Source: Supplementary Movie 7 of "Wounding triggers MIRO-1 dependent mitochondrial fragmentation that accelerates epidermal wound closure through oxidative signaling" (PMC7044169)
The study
The authors wound the epidermis of living adult C. elegans with a laser or needle, film mitochondria and wound closure, and test what proteins that control mitochondrial shape do in the response. One is MIRO-1, a Rho GTPase of the outer mitochondrial membrane with two calcium-sensing EF-hand domains.

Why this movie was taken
It follows MIRO-1 in the epidermis before and after a Micropoint UV laser wound. Two animals are stacked. Top: GFP fused to normal MIRO-1. Bottom: GFP fused to MIRO-1 with an EF-hand mutation. Green is the GFP fusion; red is mito::mKate2, which marks the mitochondrial matrix; overlap looks yellow or orange. All are expressed from the adult epidermal col-19 promoter. Confocal imaging; the clock reads 00:00 to 02:08, taken as min:s, about 2 s per frame. Scale bar 10 µm. The exact moment of wounding is not stated.

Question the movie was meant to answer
Where is each MIRO-1 version relative to the mitochondrial matrix before and after the wound, and do the two versions differ?

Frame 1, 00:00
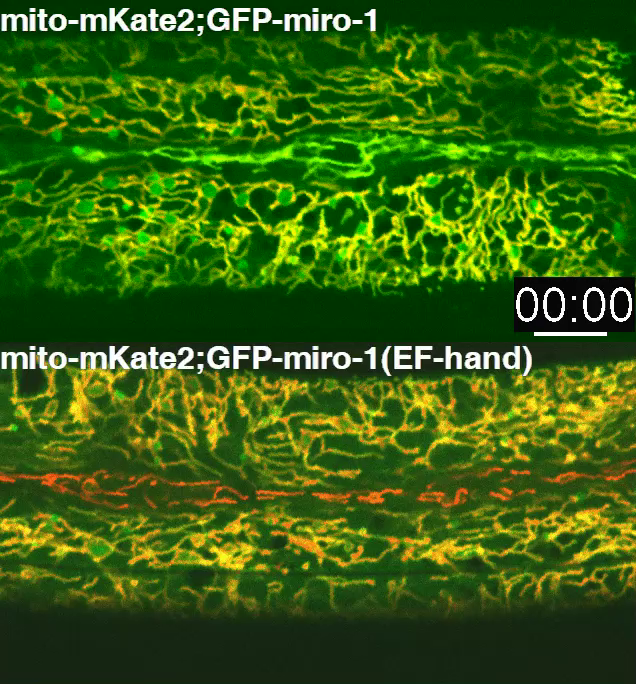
The adult worm epidermis is a thin layer dominated by the hyp7 syncytium, with a narrow seam-cell syncytium along each flank. Its mitochondria form a shared tubular network, shaped by fusion, fission and attachment to the cytoskeleton. MIRO-1 sits in the outer mitochondrial membrane; in other cells Miro couples mitochondria to motor proteins, and its EF-hands let calcium modify that coupling. Epidermal wounding is known to raise calcium sharply, so the experiment asks whether MIRO-1 changes position around the matrix, and whether intact EF-hands matter.

Both epidermises appear unwounded now: long, branched tubules run through hyp7, with no focal gap or zone of fragments. Normal and mutant MIRO-1 both follow the mKate2-labelled matrix, so the EF-hand mutation does not prevent mitochondrial targeting. Membrane and matrix are too close to separate here. The lengthwise central strip, probably the seam, is GFP-dominated in the normal-MIRO-1 animal but mKate2-dominated in the mutant; unequal transgene expression or mosaicism could explain this, so I would not attribute it to the mutation. Round GFP bodies lacking clear matrix signal, commoner in the normal-MIRO-1 animal, may be lysosome-related or autofluorescent vesicles. They are already present, so they cannot be counted later as a wound response.

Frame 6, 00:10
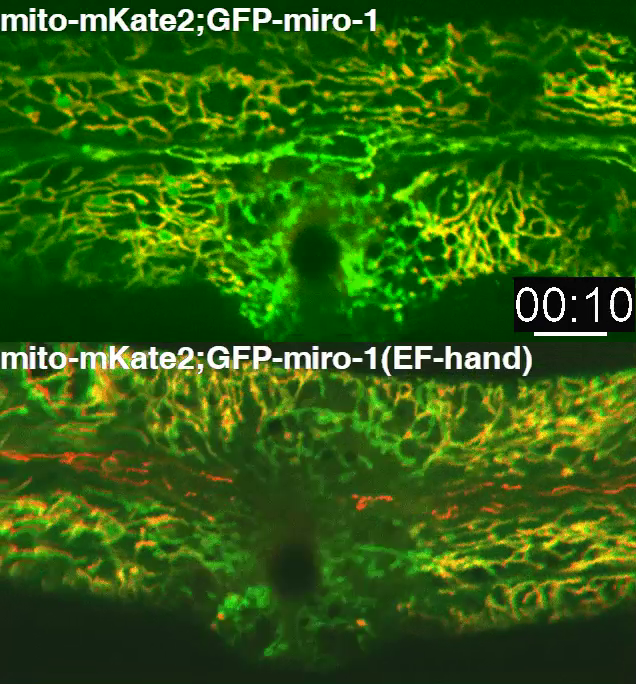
Both epidermises have now been punctured. The networks held steady through 00:08, then each shows a hole about 6 µm wide at 00:10, with the body edge beside it bulging outward, probably from internal pressure or movement. The hit falls within one 2 s clock step, unless recording paused for the laser.

Around each hole, hyp7 mitochondria have lost most of their mKate2 signal, yet short, clumped or beaded GFP-MIRO-1 profiles remain. Outer membrane, or MIRO-1 on its remnants, therefore seems to outlast the matrix label. A diffuse mKate2 haze fills the tissue around both holes and was absent before, as expected if damaged inner membranes have just spilled matrix protein; UV bleaching of mKate2 could also contribute.

Fragmentation has already begun beyond that zone in the normal-MIRO-1 animal. Hyp7 tubules across the presumed seam from the hole are breaking into short pieces and round dots that keep both markers, while tubules along the body stay long. In the mutant, most tubules outside the damaged zone are still intact.

Normal and mutant MIRO-1 both remain where matrix is lost, so intact EF-hands are not needed for that. The affected zone crosses the seam in the mutant, but differing wound placement or severity could explain that. Small membrane–matrix offsets in distant mutant tubules may be motion between channels.

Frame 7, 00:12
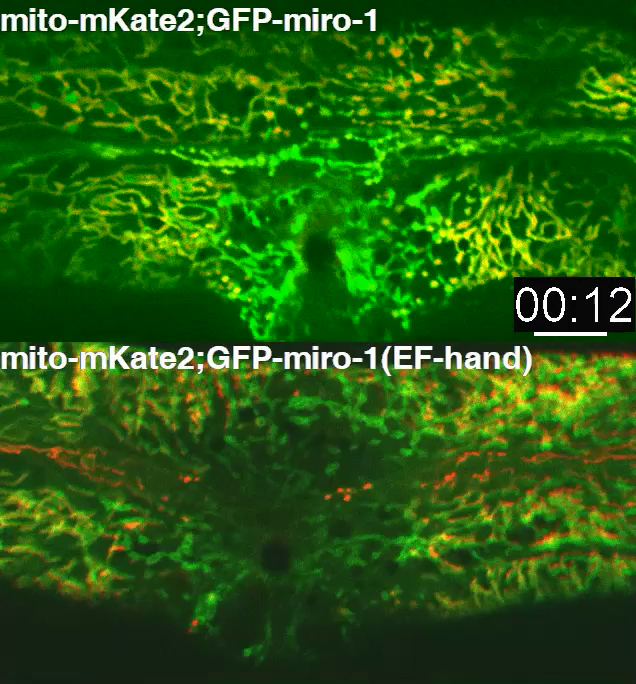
Matrix label is being lost from mitochondria progressively farther from both holes, although the laser hit was already over by 00:10. At 8–12 µm from the hole, about 70% of GFP-MIRO-1 profiles still held mKate2 at 00:10, but fewer than 20% do now in either animal, and the loss reaches hyp7 on the far side of the seam. The GFP stays in place, so the inner membrane seems to fail before MIRO-1 or its membrane is lost. An outward-moving loss is hard to explain by direct laser bleaching and suggests a spreading cause, perhaps calcium overload or osmotic stress. The mKate2 haze around the holes is fading too, as expected if spilled matrix protein disperses through the shared cytoplasm or out of the wound.

Beyond this zone in the normal-MIRO-1 animal, hyp7 across the presumed seam is now largely round dots carrying both markers, and the seam's GFP has become beaded near the wound. Because these fragments keep their matrix, breaking up need not mean rupture. Two seconds fits rapid constriction or swelling better than new gene expression.

In the mutant, seam matrix near the wound is shorter and more dotted, but distant hyp7 remains mostly tubular. This may hint at a weaker response, but movement and unequal wounds prevent a firm comparison. The broad, same-direction separation of its two markers is probably motion between channels, not MIRO-1 leaving mitochondria.

Both holes narrow to about 4 µm, probably through elastic recoil or a focus shift, since actin-driven closure of such wounds takes minutes.

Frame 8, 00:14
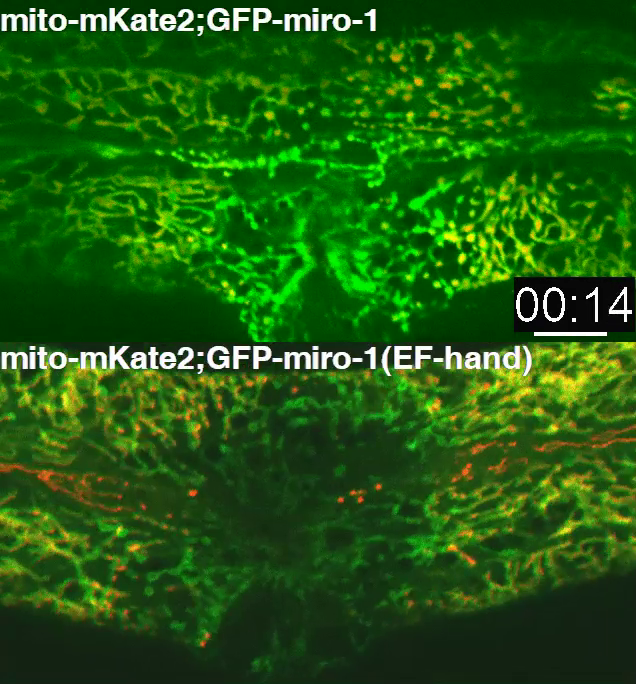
Mitochondria keep breaking into smaller units around the normal-MIRO-1 wound, while those nearest it continue to lose their matrix label. More hyp7 tubules across the seam are now separate round dots, and the network on one side of the wound is swelling into beads; both carry both markers. The seam mitochondria directly beside the wound are different: their GFP is distinctly beaded but their mKate2 is fading. Tubules on the other side of the wound stay mostly long. Both markers dim there together, so the tissue has probably left focus slightly.

In the mutant, the matrix-poor zone has also widened. Hyp7 tubules across the seam that still held mKate2 at 00:10 are now GFP-marked profiles with little or none. The two markers largely realign away from the wound, supporting motion as the cause of their earlier offset. At the edge of the zone, mKate2 forms small dots along GFP profiles that still look continuous, and the last seam matrix pieces have rounded up. The matrix compartment may be constricting before the outer membrane divides, as calcium can trigger in other cells. The mutant therefore responds too, though its distant hyp7 remains more tubular.

The mKate2 haze is almost gone from both wounds, so the spilled matrix protein has dispersed, been lost or bleached. Neither hole is distinct now; tissue movement or focus is likelier than repair within 4 s.

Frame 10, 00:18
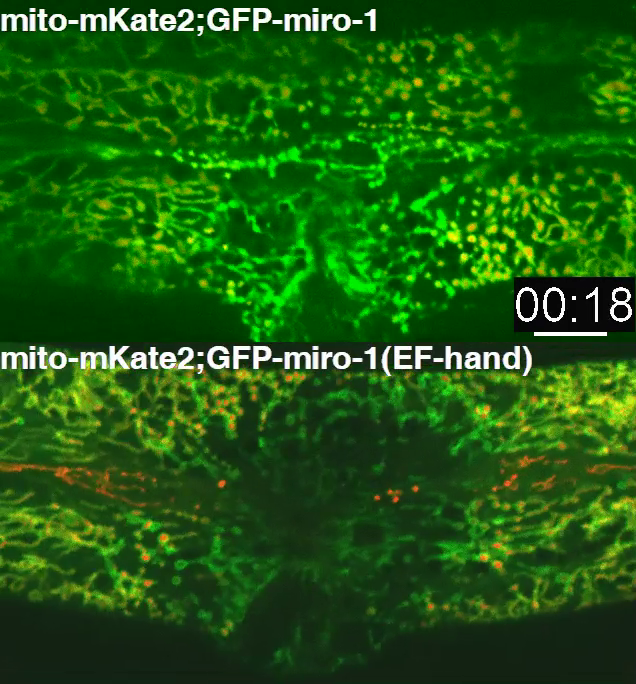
Mitochondria in both epidermises keep converting from tubules into round units, and the mutant is now clearly taking part. Beside the normal-MIRO-1 wound, the hyp7 network that was swelling into beads has largely resolved into separate dots carrying both markers, with conversion extending away from the wound. Tubules on the opposite side still stay mostly long.

In the mutant, a short matrix rod at the edge of the damaged zone has rounded into dots, and more compact mKate2 cores now lie within GFP-labelled profiles on both sides. This favours matrix constriction and rounding over leakage at these sites, because the matrix label is concentrated rather than lost. Intact EF-hands are therefore not strictly required for rounding, although any endogenous MIRO-1 could contribute. Distant mutant hyp7 remains tubular, so a slower or weaker response is possible but unproven.

Nearest both wounds, GFP remnants with little matrix signal barely change, as expected if those mitochondria were already badly damaged and no longer remodel.

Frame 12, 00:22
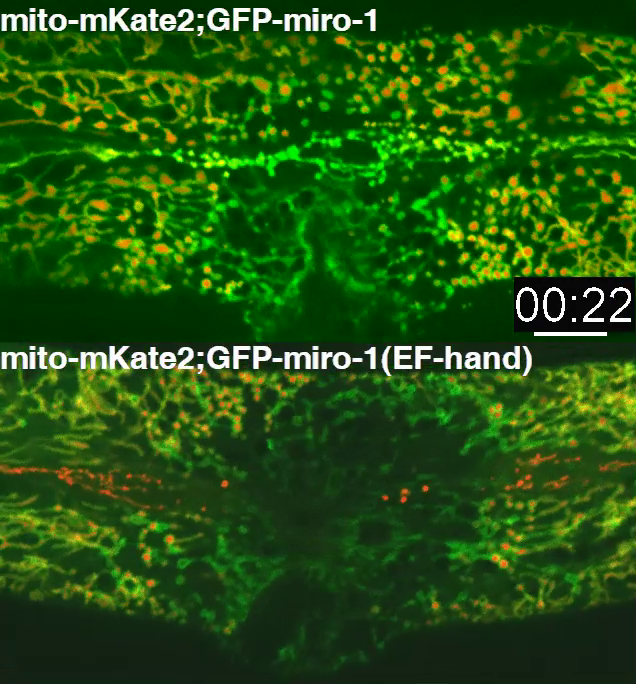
Mitochondrial rounding now extends to the side of the normal-MIRO-1 wound where tubules had stayed mostly long. Hyp7 tubules there carry swollen, mKate2-rich beads, and some end in round units, while long stretches persist farther out. Some of this appears because the tissue came into better focus between 00:18 and 00:22, so I cannot time its spread exactly. In the larger round units, GFP-MIRO-1 forms a rim around an mKate2 core, as expected for an outer-membrane protein around a retained matrix, so rounding does not visibly strip MIRO-1 away.

The better focus also tests the earlier loss of matrix label. Distant tubules regain their mKate2, but the seam beside the wound and hyp7 just beyond it do not, so their matrix loss is real and not a focus effect.

In the mutant, seam matrix continues to break up: short tubules flanking the damaged zone become rows of dots and the thicker strand looks more beaded. Distant hyp7 changes little and stays largely tubular.

GFP remnants closest to the normal-MIRO-1 wound dim over both steps. The same focus change could explain this, as could membrane loss or bleaching, so it is not evidence of MIRO-1 release.

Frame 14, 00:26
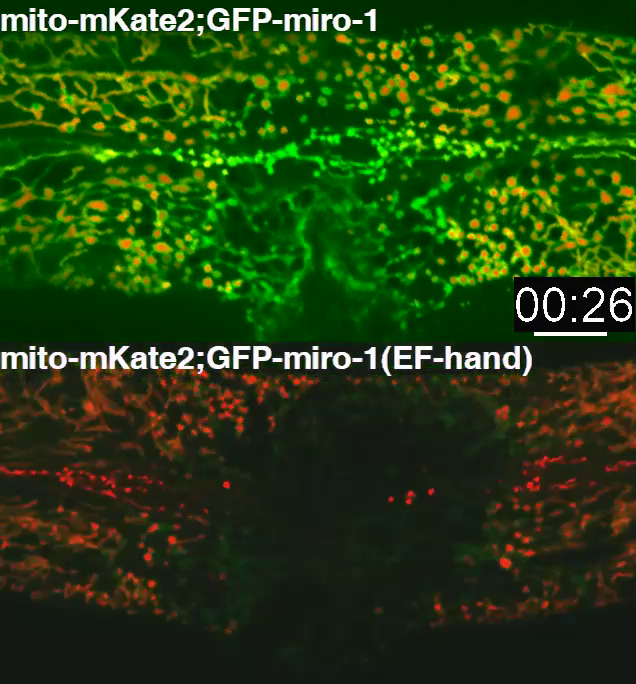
Mitochondria in both epidermises break up less over these 4 s, and a few round units now join instead. In hyp7 across the seam from the normal-MIRO-1 wound, two neighbouring round units meet between 00:24 and 00:26, and the joined body holds as much mKate2 as the two did separately. At the edge of the mutant's damaged zone, two units already touching at 00:22 draw into an elongated body at 00:24 and a rounder one by 00:26, again with most of their mKate2 conserved. Rounding up into a single outline suggests true fusion more than overlap, though optical resolution cannot prove it. Fusion has therefore not stopped entirely, with either MIRO-1 version present. Elsewhere around the normal wound, round units keep mKate2 cores and GFP-MIRO-1 rims, while tubules farther along the body remain connected.

In the mutant, GFP drops abruptly between 00:24 and 00:26, but I would not read this as MIRO-1 leaving mitochondria. It fades almost at once across the whole animal, near and far from the wound, together with the diffuse background; released protein should instead brighten the cytosol, and degradation should take longer. A lapse in GFP excitation or detection is likelier, so the two MIRO-1 versions cannot be compared here.

The mutant's mKate2 persists, showing that matrix is retained in distant tubules and in dots around the damaged zone.

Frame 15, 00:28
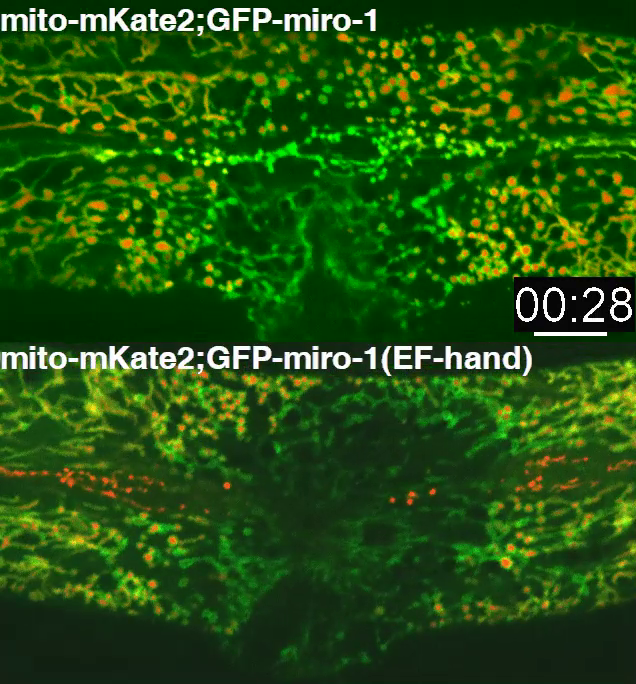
Mutant MIRO-1 is still on its mitochondria. Its GFP returns within one 2 s step, across the whole animal and in the diffuse background, to the same network it marked before. Release followed by re-targeting would not be expected to restore that pattern so quickly, so this strongly supports a lapse in GFP excitation or detection.

With both markers back, distant mutant hyp7 tubules carry MIRO-1 and matrix together. At the edge of the damaged zone, compact mKate2 cores sit within GFP profiles that are wider or still elongated, as expected if matrix has condensed or rounded while outer membrane persists around it. Closer in, MIRO-1 marks a faint, branched meshwork with almost no matrix, much like the remnants around the normal-MIRO-1 wound. Rounded seam matrix carries little GFP, but that imbalance predates wounding and is not MIRO-1 loss.

The normal-MIRO-1 epidermis barely changes: round units keep their cores and rims, consistent with the rapid breakup having slowed.

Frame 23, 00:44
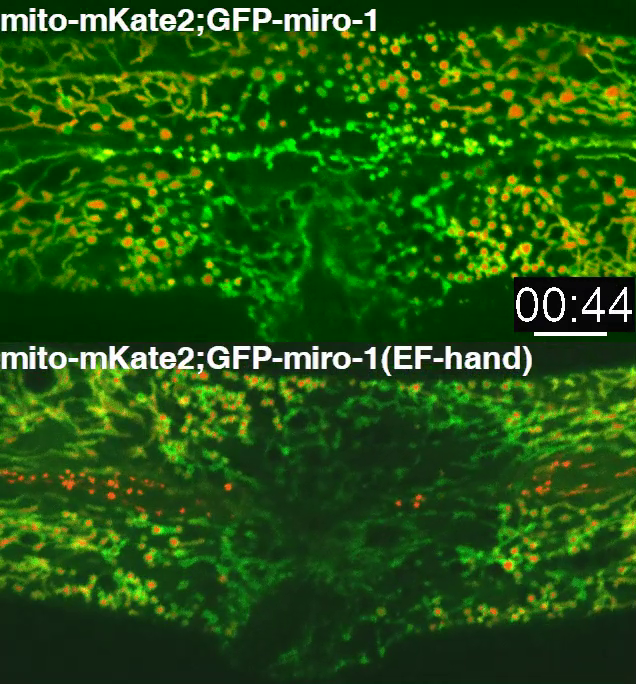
Mitochondria in both epidermises have settled into a fragmented state, with slow remodelling after the rapid breakup. Around the normal-MIRO-1 wound, most hyp7 round units keep mKate2 cores inside GFP-MIRO-1 rims and do not move visibly into the damaged zone. The pair that met across the seam at 00:26 relaxes into one round body by about 00:36, with its mKate2 conserved, as a fused mitochondrion would. Seam GFP beside the wound resolves into more separate beads.

Single mitochondria still lose their matrix label. In the mutant, one seam dot loses most of its mKate2 between 00:34 and 00:38, while three neighbours a few micrometres away keep theirs, so it has neither left focus nor joined them. Across the seam from the normal-MIRO-1 wound, a few round units near the edge of the damaged zone start to lose mKate2 while their GFP-MIRO-1 stays as bright. Inner-membrane failure, such as a permeability transition, fits an abrupt loss in one organelle better than bleaching, though only the matrix label is seen.

The remaining mutant seam strands and rods become fewer, more distinct matrix dots, and hyp7 beyond its damaged zone remains largely tubular. Remnants nearest both wounds persist without regaining matrix, and neither MIRO-1 version visibly leaves its mitochondria.

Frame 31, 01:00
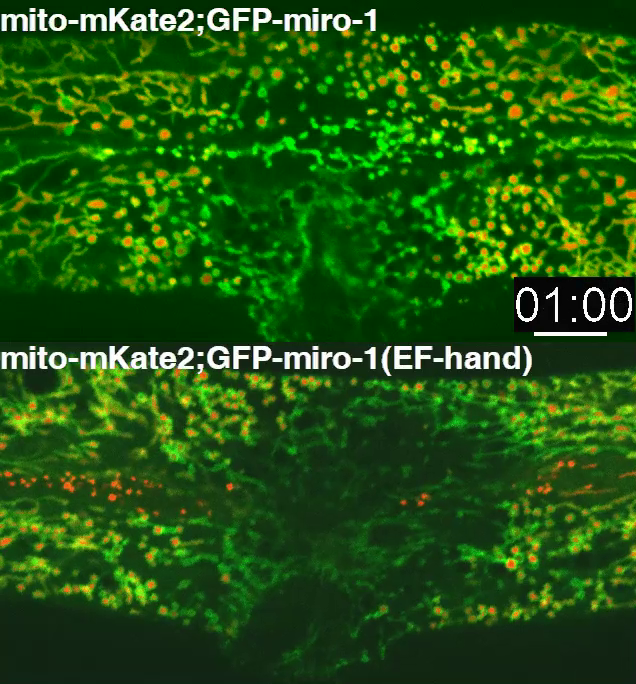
Mutant hyp7 mitochondria keep rounding, and the change now reaches tissue that earlier notes called largely tubular. On both sides of the damaged zone, elongated profiles carrying both markers gradually give way to shorter pieces and round units with compact mKate2 cores inside GFP-MIRO-1(EF-hand) profiles. The shift builds over the 16 s, with no sudden step. The mutant response may therefore be slower than the normal one rather than absent, although a different wound size or calcium exposure could also delay it. Seam matrix changes little: its dots persist, and some rods farther from the wound stay elongated.

The normal-MIRO-1 epidermis changes slowly. One short, isolated tubule shrinks into a single round unit without visibly dividing, so rounding here can be a change of shape as well as fission. Near the damaged zone, a few round units finish losing their mKate2; one falls almost to nothing while its GFP-MIRO-1 stays as bright as before. That unit shows MIRO-1 remaining on a mitochondrion after its matrix label has gone, well after the laser hit. Most other units keep their cores and rims, and distant tubules stay connected.

Both MIRO-1 versions still surround the retained matrix. The GFP-marked remnants regain no mKate2, and intact mitochondria do not visibly repopulate either damaged zone, so there is no sign of network recovery within this first minute.

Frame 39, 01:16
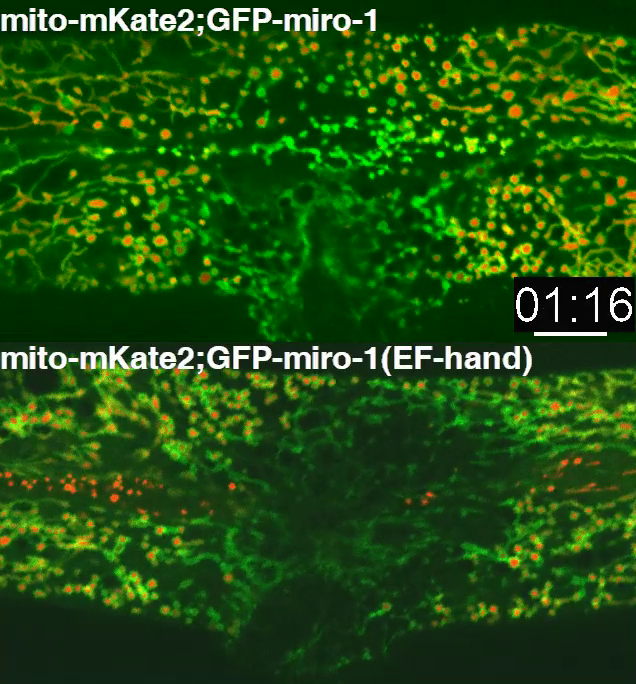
Distant mutant hyp7 is still converting slowly from tubules to round units, about a minute after wounding. Well to one side of the damaged zone, compact pieces rise from about a quarter to a third of the matrix-labelled area over these 16 s, as a tangle of tubules resolves into a row of mKate2 cores within GFP-marked profiles. So gradual a change far from the wound could reflect a signal that lasts, or mitochondria that respond slowly to one already past.

Around the normal-MIRO-1 wound, the same round units persist with mKate2 cores and GFP-MIRO-1 rims. Seam GFP on one side looks slightly thinner and more beaded, but part of the nearby hyp7 network dims in both markers, which suggests a small focus drift.

In the mutant, cores and surrounding GFP shift slightly together, as expected for tissue movement rather than transport of individual mitochondria. The three seam matrix dots left inside its damaged zone are all still present, though two are fading, and nearby rods stay elongated.

In other cells, calcium binding to Miro can halt motor-driven transport. Mitochondria barely travel in either animal here, so this stillness neither supports nor excludes such a role. Neither MIRO-1 version visibly redistributes, and the matrix-poor remnants neither recover nor clear.

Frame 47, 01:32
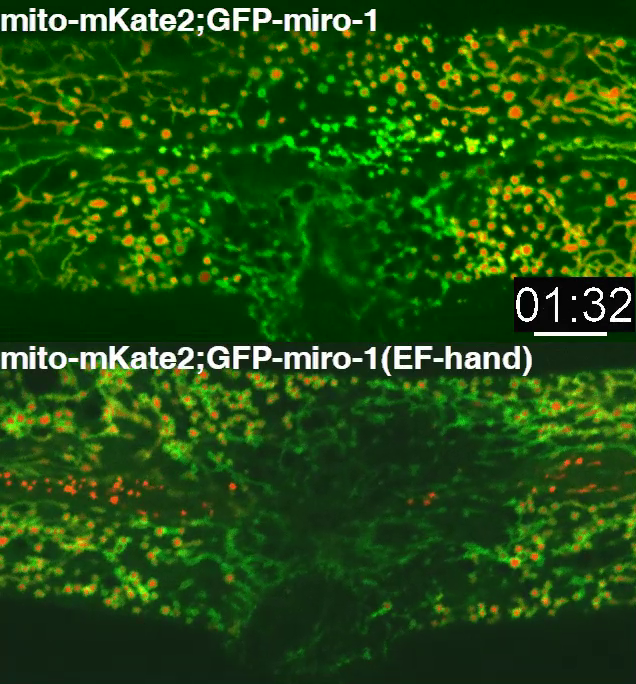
Distant mutant hyp7 rounds a little further over these 16 s, with compact pieces now just under half of the matrix-labelled area to one side of the damaged zone. Clusters that were joined separate into clearer mKate2 cores within their GFP-marked profiles. Closer to the wound, the compact cores, seam dots and elongated seam rods persist with little change.

Around the normal-MIRO-1 wound, the same round units keep their mKate2 cores and GFP-MIRO-1 rims in nearly the same places. Part of the tubular network beyond them fades in both markers, probably by leaving focus, so only the tubules still in view can be called connected. Slight dimming of some mutant GFP remnants is too small to separate from bleaching or focus drift.

In worm epidermal wounds, calcium is known to stay raised for minutes, so late rounding in the mutant could still be driven by it, and the plateau in the normal-MIRO-1 animal need not mean the signal has ended. Mitochondria exposed to enough calcium or mechanical stress may already have rounded, leaving tubules beyond that range intact; calcium is not measured here. Both MIRO-1 versions remain around retained matrix, so their localization shows no late divergence, and the matrix-poor remnants are neither cleared nor replaced.

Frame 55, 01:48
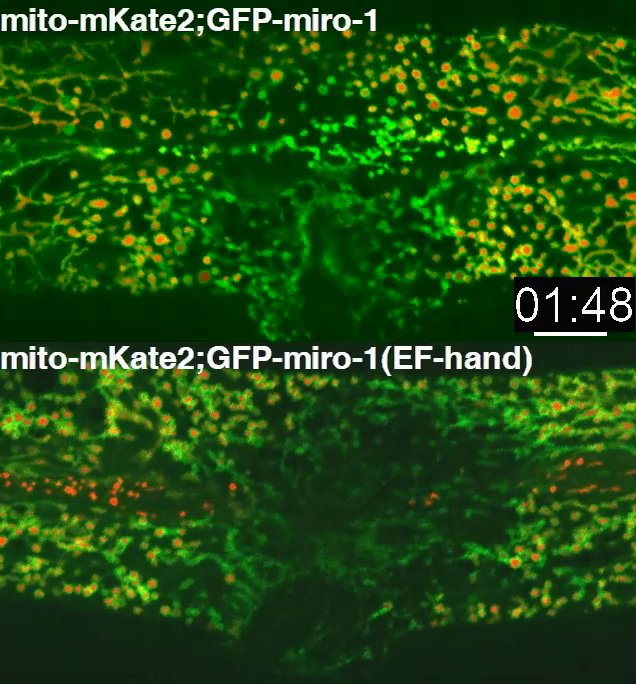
Mitochondria in both epidermises stay rounded, with no clear new breakup, reconnection or travel; the slow rounding of distant mutant hyp7 has levelled off. Around the normal-MIRO-1 wound, neighbouring round units keep separate mKate2 cores even where their GFP-MIRO-1 rims appear to touch. Unlike the pairs that merged in the first half minute, these contacts lead to no visible matrix fusion, so such events seem to have become rare. Nor do round units stretch back into tubules, which argues against a brief elastic deformation that relaxes within seconds.

In cultured mammalian cells, raised calcium can round mitochondria through Miro without the fission protein Drp1 (PMC7523470), and in worm epidermal wounds fragmentation is also reported to need MIRO-1 but not DRP-1 (PMC9712903). Rounding here could therefore include such a shape change as well as division. The mutant's persistent round cores show that rounding can occur with the EF-hand mutant present, but endogenous MIRO-1, if retained, could still supply calcium sensing.

Fading of small mutant seam dots is gradual and could be bleaching, focus or slow matrix loss. Both MIRO-1 versions remain around retained matrix and on the matrix-poor remnants, so their localization still does not diverge.

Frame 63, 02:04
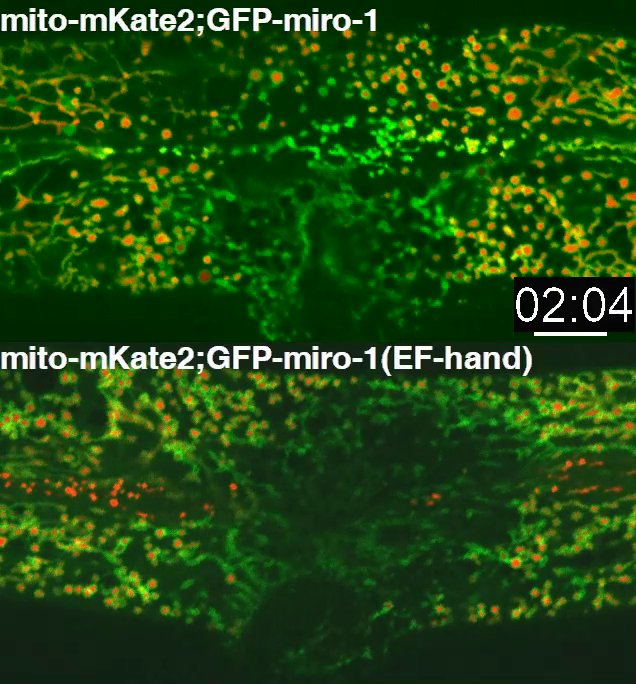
Mitochondria in both epidermises remain in the same fragmented state almost two minutes after injury, with no clear new division, reconnection or travel. Around the normal-MIRO-1 wound, individual round units can be followed throughout, each keeping its mKate2 core and GFP rim, while the tubules still in focus farther along the body stay joined. Mutant hyp7 and seam matrix are equally stable. GFP on the matrix-poor remnants beside the normal-MIRO-1 wound is now modestly dimmer than soon after injury, whereas round units have kept nearly all of theirs. Slow membrane loss could cause that, but so could local focus, and the remnants keep their shape.

Both MIRO-1 versions thus stay on mitochondria, around the matrix wherever matrix is retained and on the matrix-poor remnants near the wound. The main visible difference was timing, with slower rounding in mutant hyp7, but one animal each, unequal wounds and possible endogenous MIRO-1 keep that provisional. Unchanged targeting does not rule out calcium altering MIRO-1's activity in place.

In other worm-wounding work, mitochondrial superoxide promotes actin-based closure over a longer period (PMC7855202). Fragmentation this early could feed that signal, but neither superoxide nor closure is measured here.

